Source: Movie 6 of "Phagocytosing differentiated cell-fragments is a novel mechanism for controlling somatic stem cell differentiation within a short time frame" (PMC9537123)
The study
The authors incubate human Muse cells (SSEA-3-positive stem cells sorted from bone marrow mesenchymal stem cells) and other stem cells with fragments of apoptotic differentiated cells. They test whether the stem cells take the fragments up and whether this affects their differentiation.

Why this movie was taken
It is the annexin V condition. Annexin V interferes with phosphatidylserine-dependent recognition of dying cells. Muse cells express GFP (green). The fragments come from the mouse liver line Hepa1-6 expressing mCherry (red), killed with etoposide and pretreated with annexin V. The counterstain is Hoechst 33342 (nuclear DNA, presumably the blue). Live laser confocal imaging in culture, Z-series every 15 min at 37 °C; the caption gives 24 h. Single panel, analysed and rendered in 3D with Imaris, so view, magnification and displayed objects may change through software. No clock or scale bar is visible in the first and last frames.

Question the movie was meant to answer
When the fragments are pretreated with annexin V, how do Muse cells and fragments interact over time, and where are the fragments relative to the cells?

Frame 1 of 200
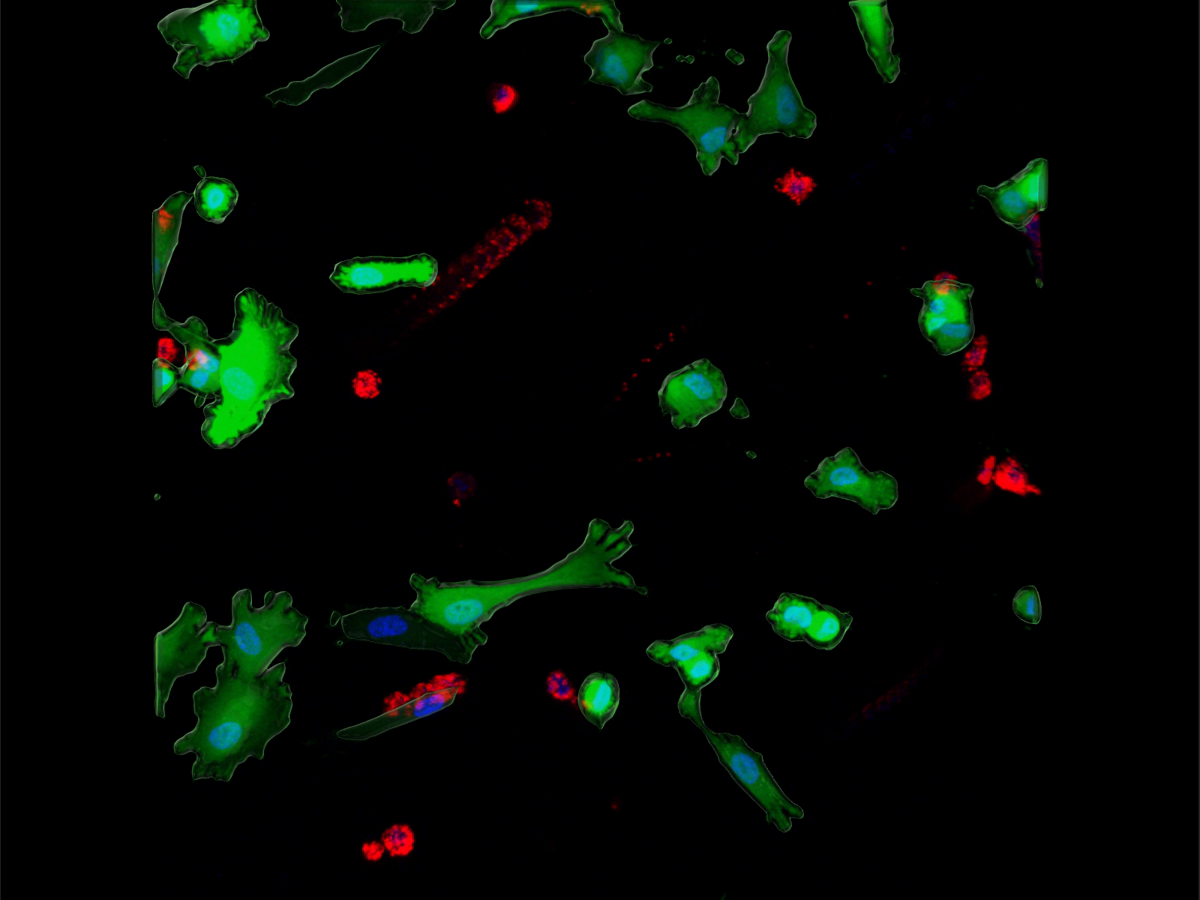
Muse cells are adherent, migratory stromal stem cells, and here they share a dish with the remains of hepatocyte-lineage Hepa1-6 cells killed by etoposide. Dying cells expose phosphatidylserine on their outer membrane leaflet. In other systems, phagocytes bind it directly or through bridging proteins, wrap actin-driven membrane around the corpse and degrade it in phagolysosomes. Annexin V covers phosphatidylserine, so this experiment asks whether Muse cells still capture fragments when that signal is masked, or whether contact fails to become uptake.

At the outset the GFP-expressing Muse cells are attached and mostly healthy-looking: some are elongated and polarised, others spread with scalloped, lamellipodium-like margins, and a few are compact. One compact pair with two rounded nuclei may be recently divided daughters. The mCherry-bearing remains are mostly separate, lying as granular clusters about the size of a Muse cell nucleus or smaller; several retain Hoechst-stained DNA, as expected of apoptotic bodies. The dotted mCherry streaks are probably loose fragments drifting during the Z-series.

Separation is not complete. mCherry already overlaps a few Muse cells, including the cluster beside the large spread cell, and borders others. In this rendered view, overlap could mean fragments bound on top, lying beneath or already engulfed, so blocking cannot yet be judged.

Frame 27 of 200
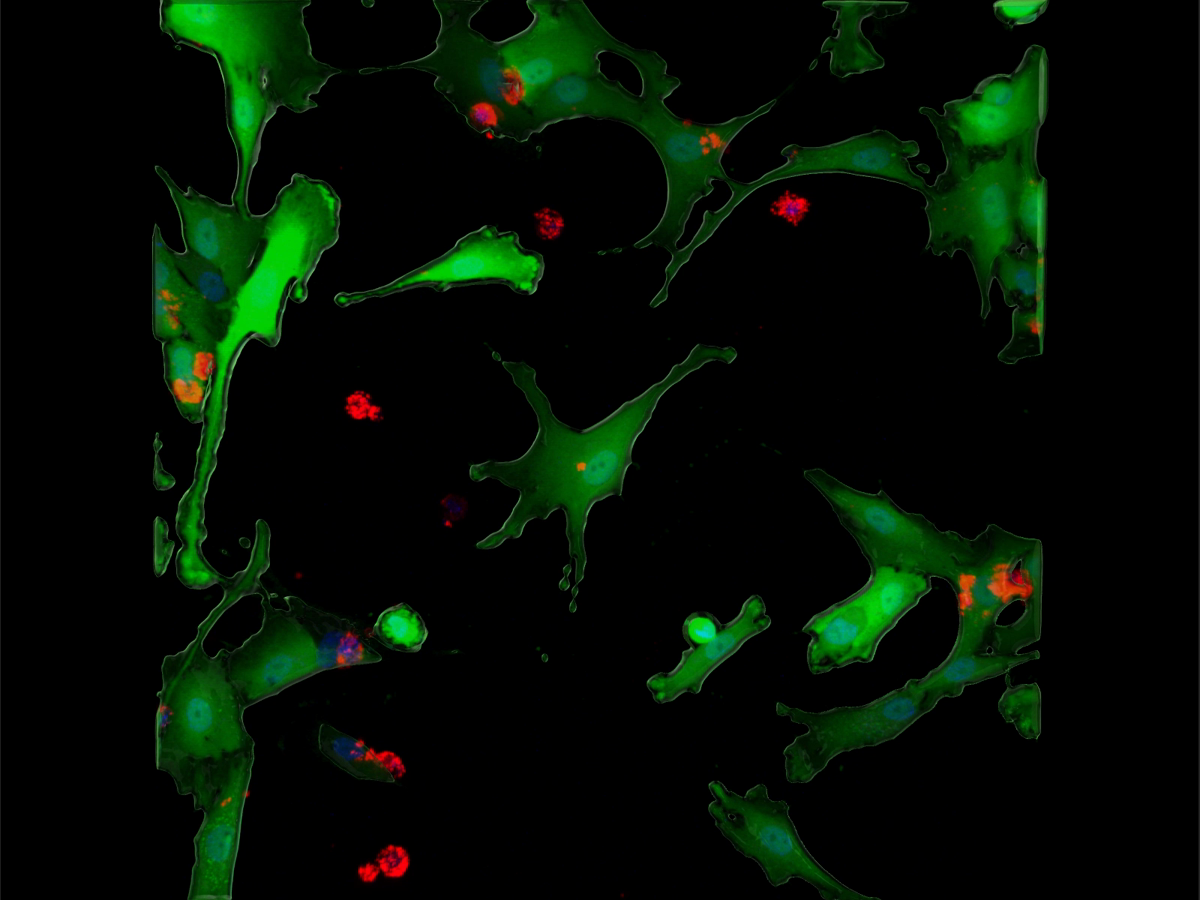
The Muse cells have shifted from compact or scalloped shapes to elongated, branched migratory ones, and their searching brings them onto fragments despite the annexin V pretreatment. This probably reflects Rac-driven protrusion and actomyosin retraction. One Hoechst-containing fragment first lies over the cell that later becomes star-shaped, but that cell moves off without it. A thin process from a dim neighbour then holds the fragment at its tip until the process shortens and the fragment ends up over the neighbour's cell body, as if reeled in; a bright cell stuck to the other side comes along and may have pushed. Below, a small dim cell that already carries a few clusters crawls onto a free fragment and keeps it. The star-shaped cell carries a small mCherry speck that stays with it as it migrates and now sits beside its nucleus, suggesting firm attachment or uptake. Near the right border, larger clusters now overlap cells.

Several isolated fragments remain where they were, bright and untouched, so encounter limits capture as well as recognition. The early streaks have gone, and a new stationary fragment near one supports drift. Annexin V has not abolished association, perhaps through incomplete masking or other receptors, but the overlap does not prove engulfment, and one cell has already lost a fragment it touched.

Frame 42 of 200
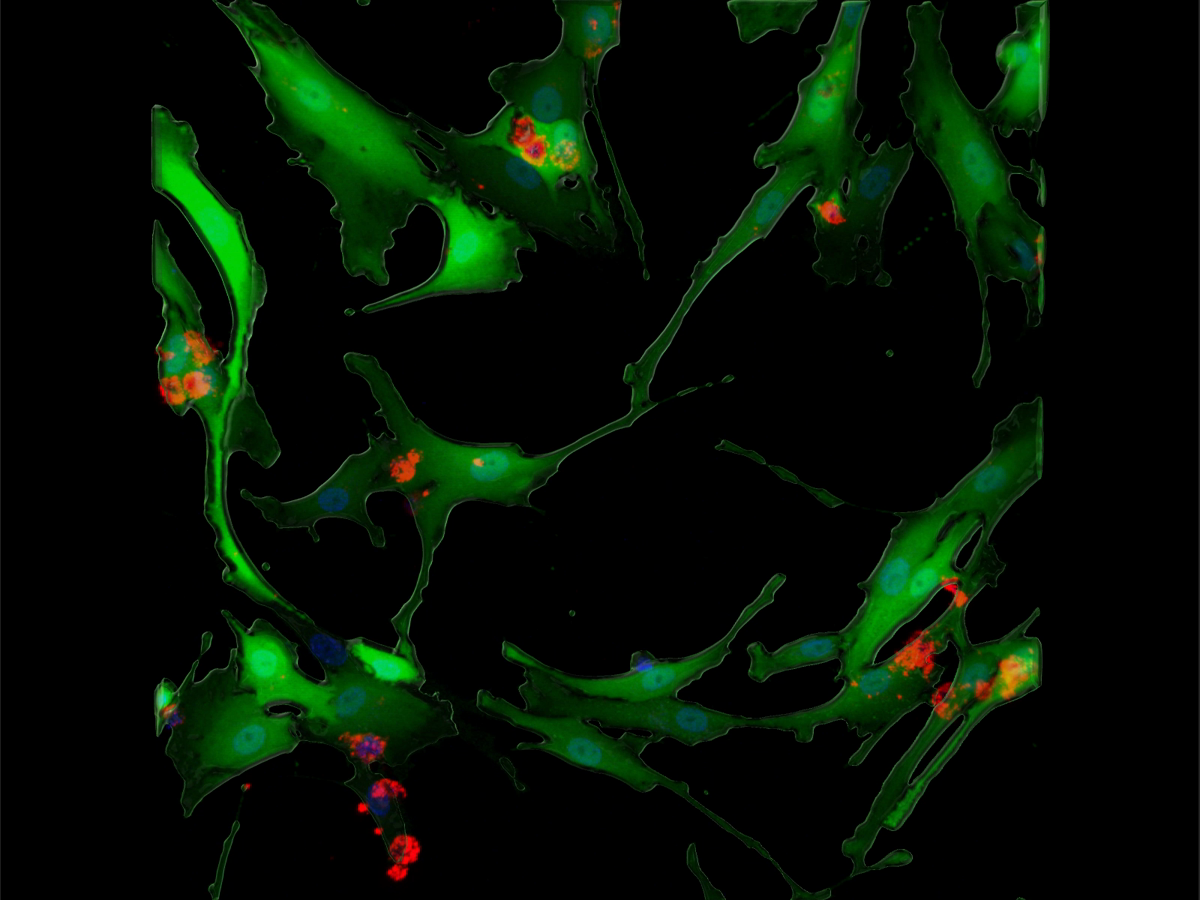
The Muse cells now gather fragments that had lain untouched, which supports encounter as the earlier limit: once a process arrives, annexin V does not prevent capture. The star-shaped cell shows the sequence best. It extends an arm over an isolated fragment, and the fragment then moves nearly two nuclear lengths back along the arm in about 1.5 h, while the arm stays extended and the nucleus advances toward it. Since the arm itself does not shorten, the fragment is transported along it, probably by adhesion receptors coupled to retrograde actin flow on the surface, or inside by motors if already enclosed. Another arm covers the faint Hoechst-containing remnant.

Elsewhere, the dim upper cell spreads and the nearby free fragment apparently joins its perinuclear cluster. Migrating cells reach the fragment at upper right. The small dim cell at lower left, already loaded with clusters, first presses against its neighbour's Hoechst-containing cluster, then crawls on and reaches the lowest pair.

The older speck still follows the star cell's nucleus, and clusters near both side borders remain strongly mCherry-positive, so there is no clear clearance yet. Residual exposed phosphatidylserine or other receptors could explain the binding; Muse cells are reported to use CD36, ITGB3, LRP-1 and RAGE as phagocytosis receptors (PMC11983611). Cotransport makes internalisation more plausible, but surface carriage would look similar.

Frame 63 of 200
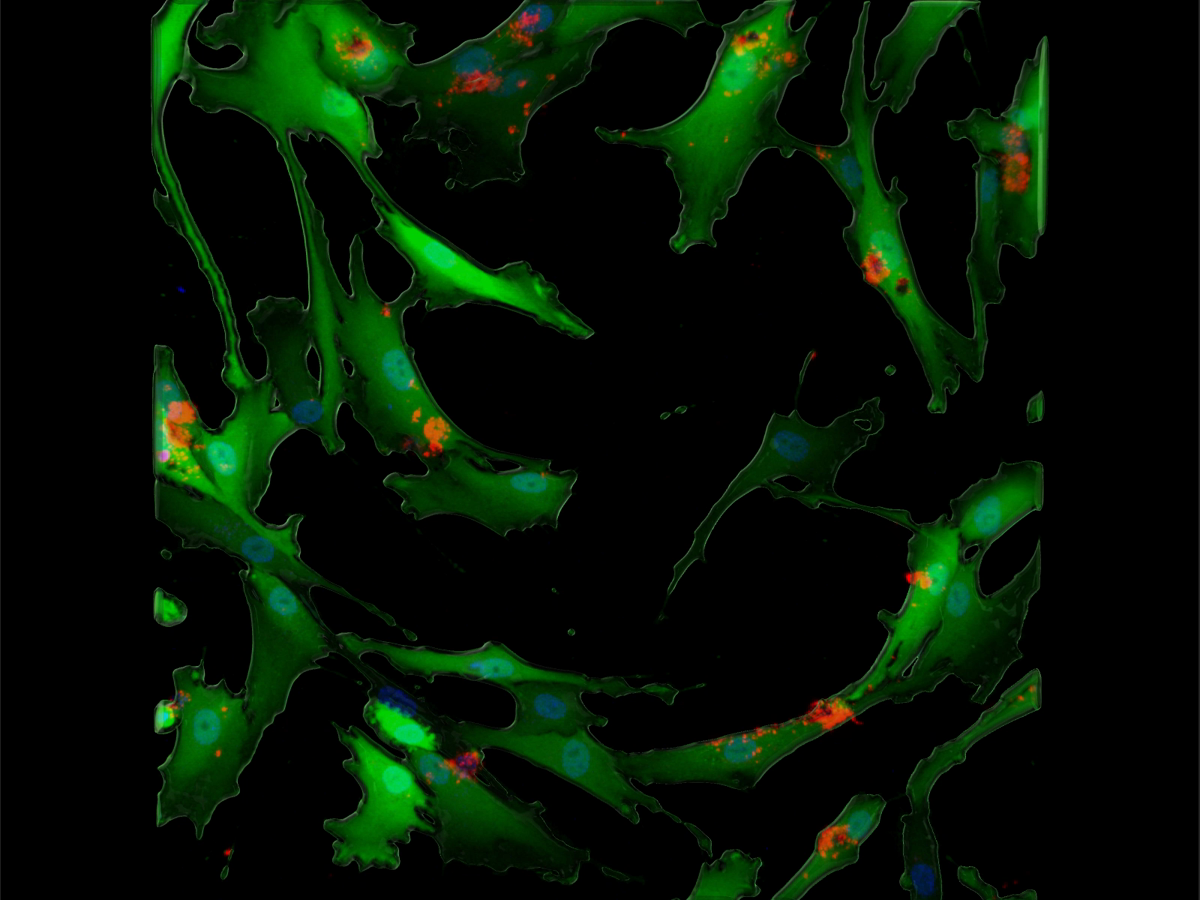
The Muse cells now look as if they are processing captured material as well as collecting it. In the dim cell at the top, compact mCherry clusters loosen into granules scattered through the cytoplasm, and small puncta surround the nuclei of cells at upper and lower right. This is probably phagosome fission and transport along microtubules, though surface-bound fragments could also break apart. At upper right, the cell that captured a fragment carries it beside its nucleus. A separate mCherry-edged pocket that excludes cytosolic GFP also lies there and stays with the nucleus. Such a pocket favours vacuolar uptake, although a deeply indenting fragment could look similar.

The dim neighbour that had come up against the star-shaped cell crawls away without visible cargo, while the star cell narrows to a spindle and keeps the cluster near its nucleus. The small dim cell at lower left carries the lowest fragment pair out of view, so that loss is transport and not clearance. Abundant mCherry persists, so annexin V has not prevented stable association, and degradation remains unproven.

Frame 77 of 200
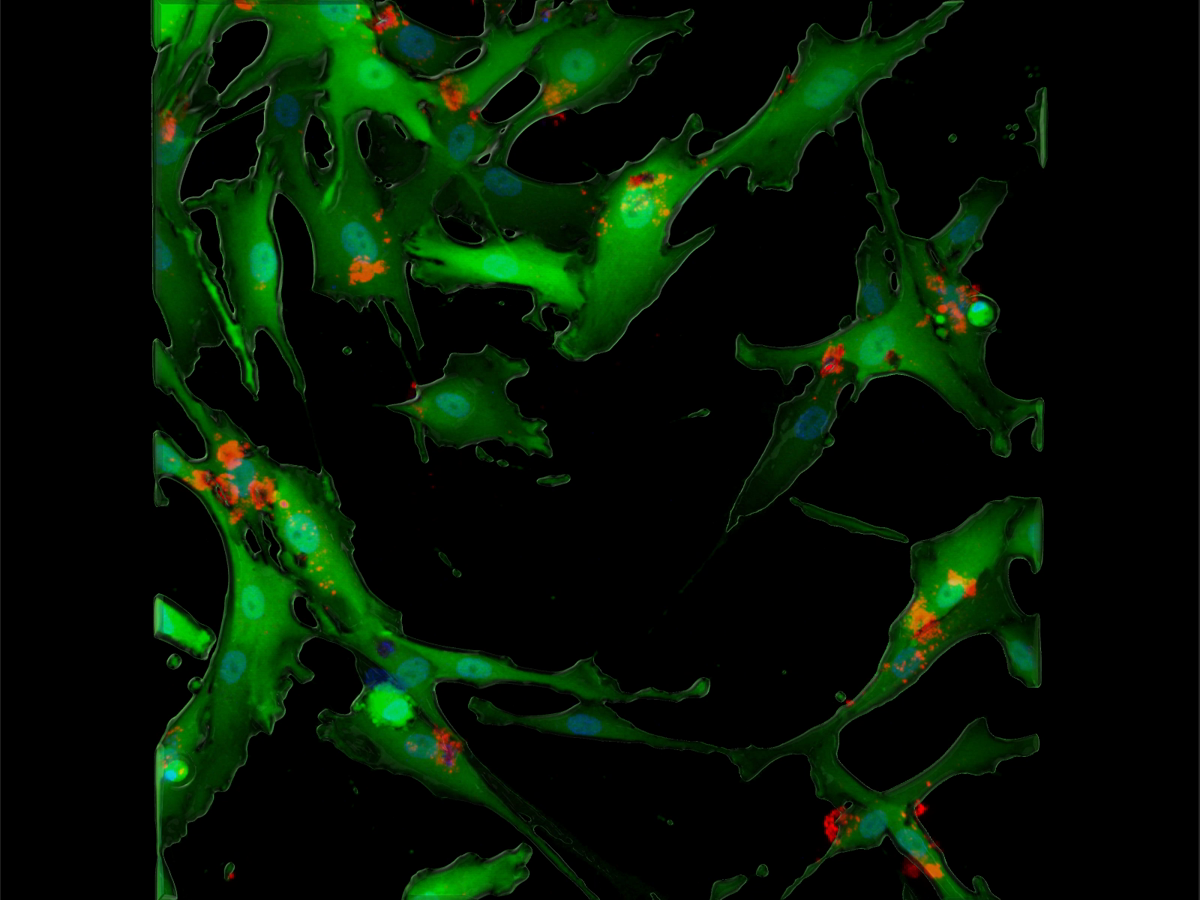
The Muse cells keep migrating and carry their mCherry cargo with them, so annexin V has not made the attachment easy to break. The upper-middle cell crawls down toward the bright spindle-shaped cell, its granules first bunched behind the nucleus and then spread around it. At lower right, another cell moves its nucleus and string of puncta toward its neighbour. Such perinuclear gathering fits endosomes or phagosomes moved along microtubules. At upper right, a dark pocket stays beside the nucleus through a major shape change, favouring a vacuole.

Not all cargo need be internal: at the bottom right, one cluster now projects beyond the GFP-marked cell body, so it is probably surface-bound or being lost.

A migrating cell that had crawled in from the upper right slides across the cluster-bearing cell and leaves again. The main cluster stays with its carrier, while the newcomer departs with tiny specks near its nucleus, now partly at its trailing tip. It may have brought some of them, or picked them off the faint remnant at the carrier's edge. Small, bright GFP spheres with Hoechst signal near both side borders may be dying Muse cells, adding a second source of remains. mCherry shows no clear clearance.

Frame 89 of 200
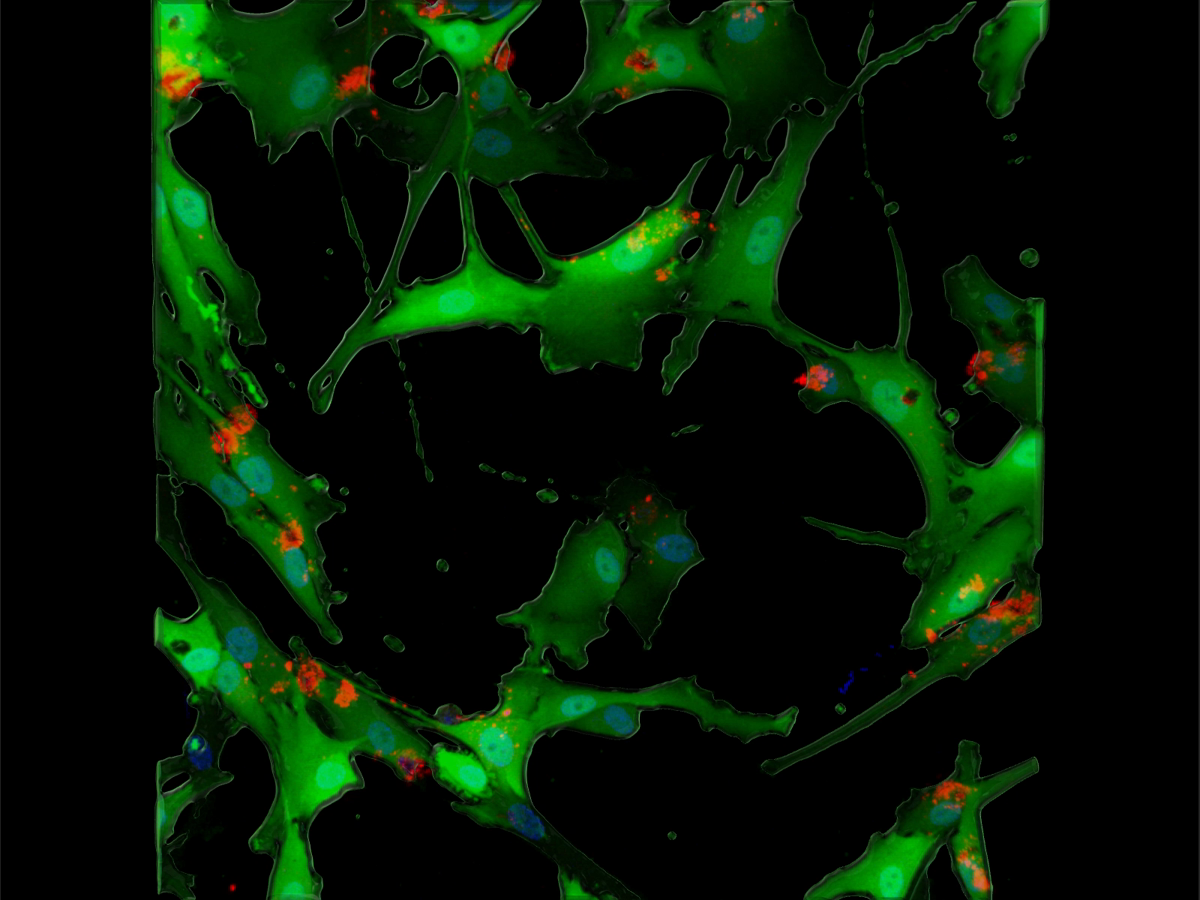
The Muse cells are now dividing shared heaps of cargo as they crawl apart, which helps separate loosely bound material from material each cell truly owns. In the lower-left group, the heap around one nucleus breaks up: some clusters stay flanking the upper nuclei, while others travel down with a dim cell that stretches toward its neighbours. By contrast, the bright cell's scattered fine granules keep close to its nucleus over a long migration, as expected of phagosomes or endosomes moved along microtubules. The mCherry-edged dark pocket at upper right likewise follows its nucleus.

Where a dim spindle cell leaves that neighbourhood, the cluster it had touched stays behind with the remaining cells, so contact alone does not establish possession. The protruding cluster at bottom right seems drawn back over its cell, so my suggestion that it was being lost looks wrong. Beaded GFP threads, probably broken retraction fibres, mark the cells' former paths. mCherry remains abundant despite annexin V, and complete digestion is not evident.

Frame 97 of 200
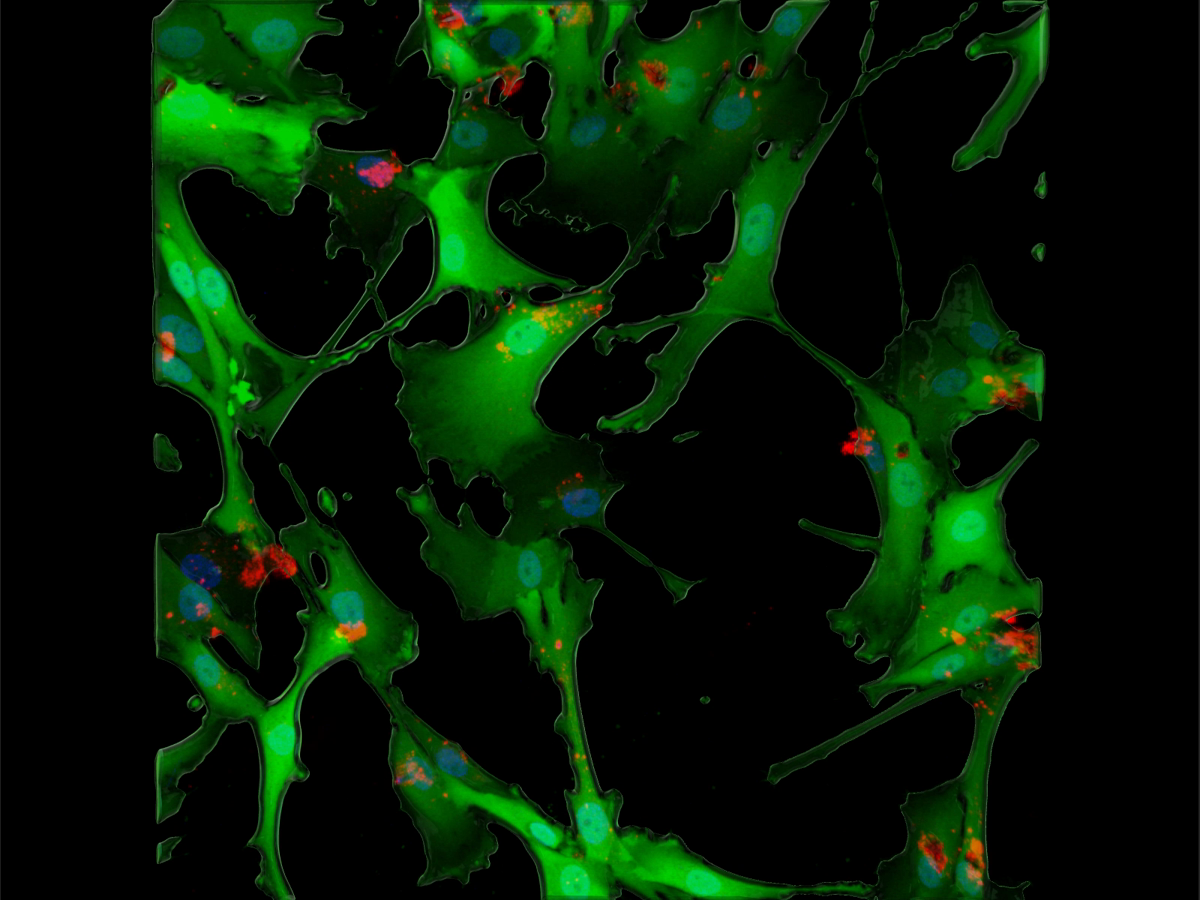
The Muse cells are now exchanging large clusters while keeping their fine granules, which suggests two states of cargo: clumps held at the surface and small particles probably inside. In the lower-left group, a cluster beside a dim cell's nucleus reaches the junction with two neighbours. The dim cell crawls away with only fine perinuclear puncta, and the cluster ends up against the nucleus of the cell arriving from above. That cell apparently leaves its own older cluster behind as its nucleus advances. Another clump is briefly stranded without visible GFP around it, then contacted again. Engulfed material should not detach so easily, so riding with a cell, as I described earlier, does not prove possession.

By contrast, the bright central cell's granules, and the mCherry-edged pocket at right, stay beside their nuclei through further shape changes. The annexin V-treated clumps still bind, but probably loosely. Reduced engulfment is possible, though large clumps may simply be harder to ingest.

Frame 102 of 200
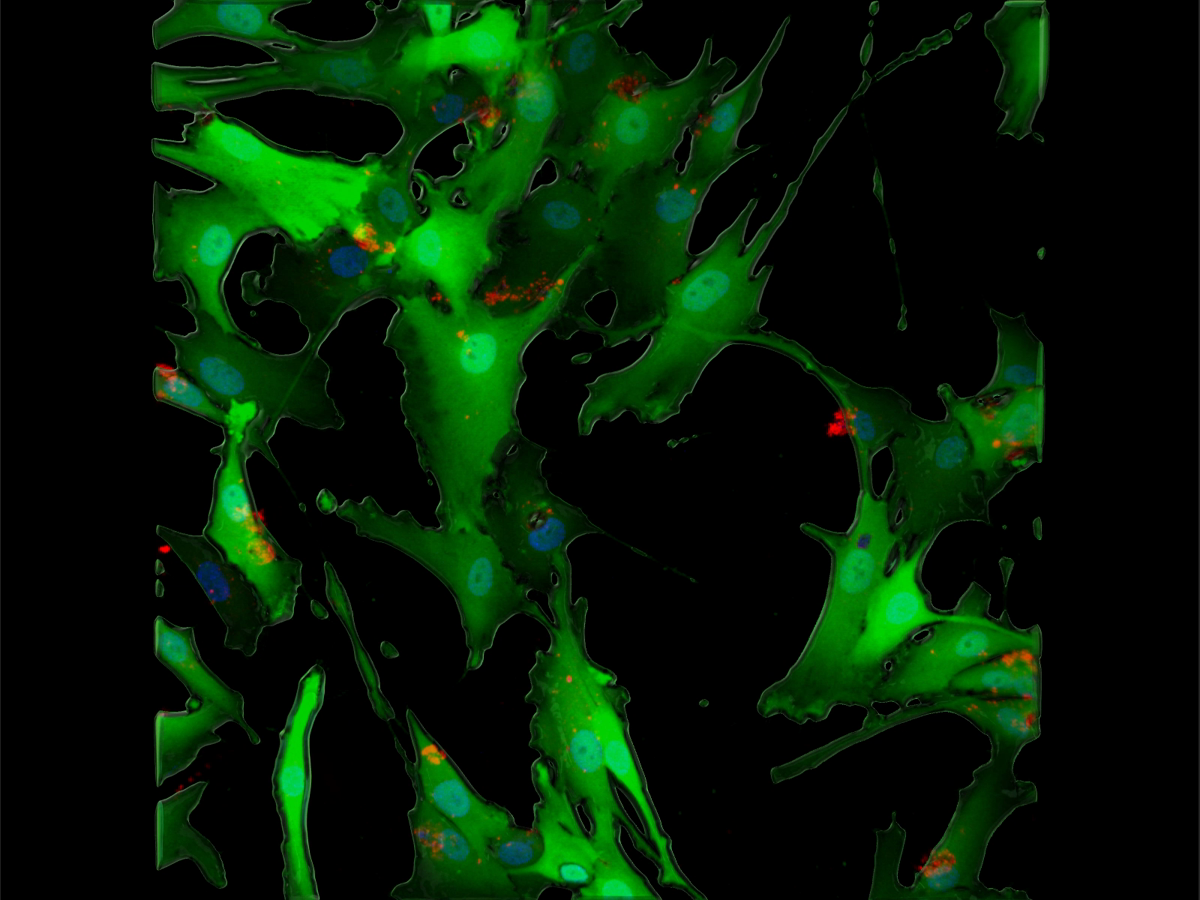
The Muse cells keep passing cargo between them, and even fine granules now prove separable from their carrier. The bright central cell's nucleus moves off with only a few puncta. Most of its granules stay at its upper margin, where they lose GFP overlap and come to lie beside or over a dim neighbour. My inference that their perinuclear position meant internalisation was therefore too strong: many were probably surface-bound, though release or transfer to the neighbour is possible.

Above it, a large cluster leaves a dim cell's nucleus, quickly reaches the bright neighbour, then shifts back to their junction, as if pulled by competing protrusions. At lower left, a cell moves its nucleus down to a clump its process had already contacted, while another drags its cluster at its trailing tip.

The stronger case for uptake is pockets. The right-hand one has excluded GFP and followed its nucleus for more than 7 h, and it now shows Hoechst signal within its mCherry-marked contents, probably apoptotic DNA. Its low GFP argues against a nuclear bud, since that cell's nucleus is filled with GFP. In the dim central cell, a second dark pocket appears within about 15 min among mCherry specks, and the nucleus beside it becomes notched. Many clumps dim together in the last step, too abruptly for digestion and probably a display change. Annexin V has left adhesion intact; how much becomes engulfment remains unresolved.

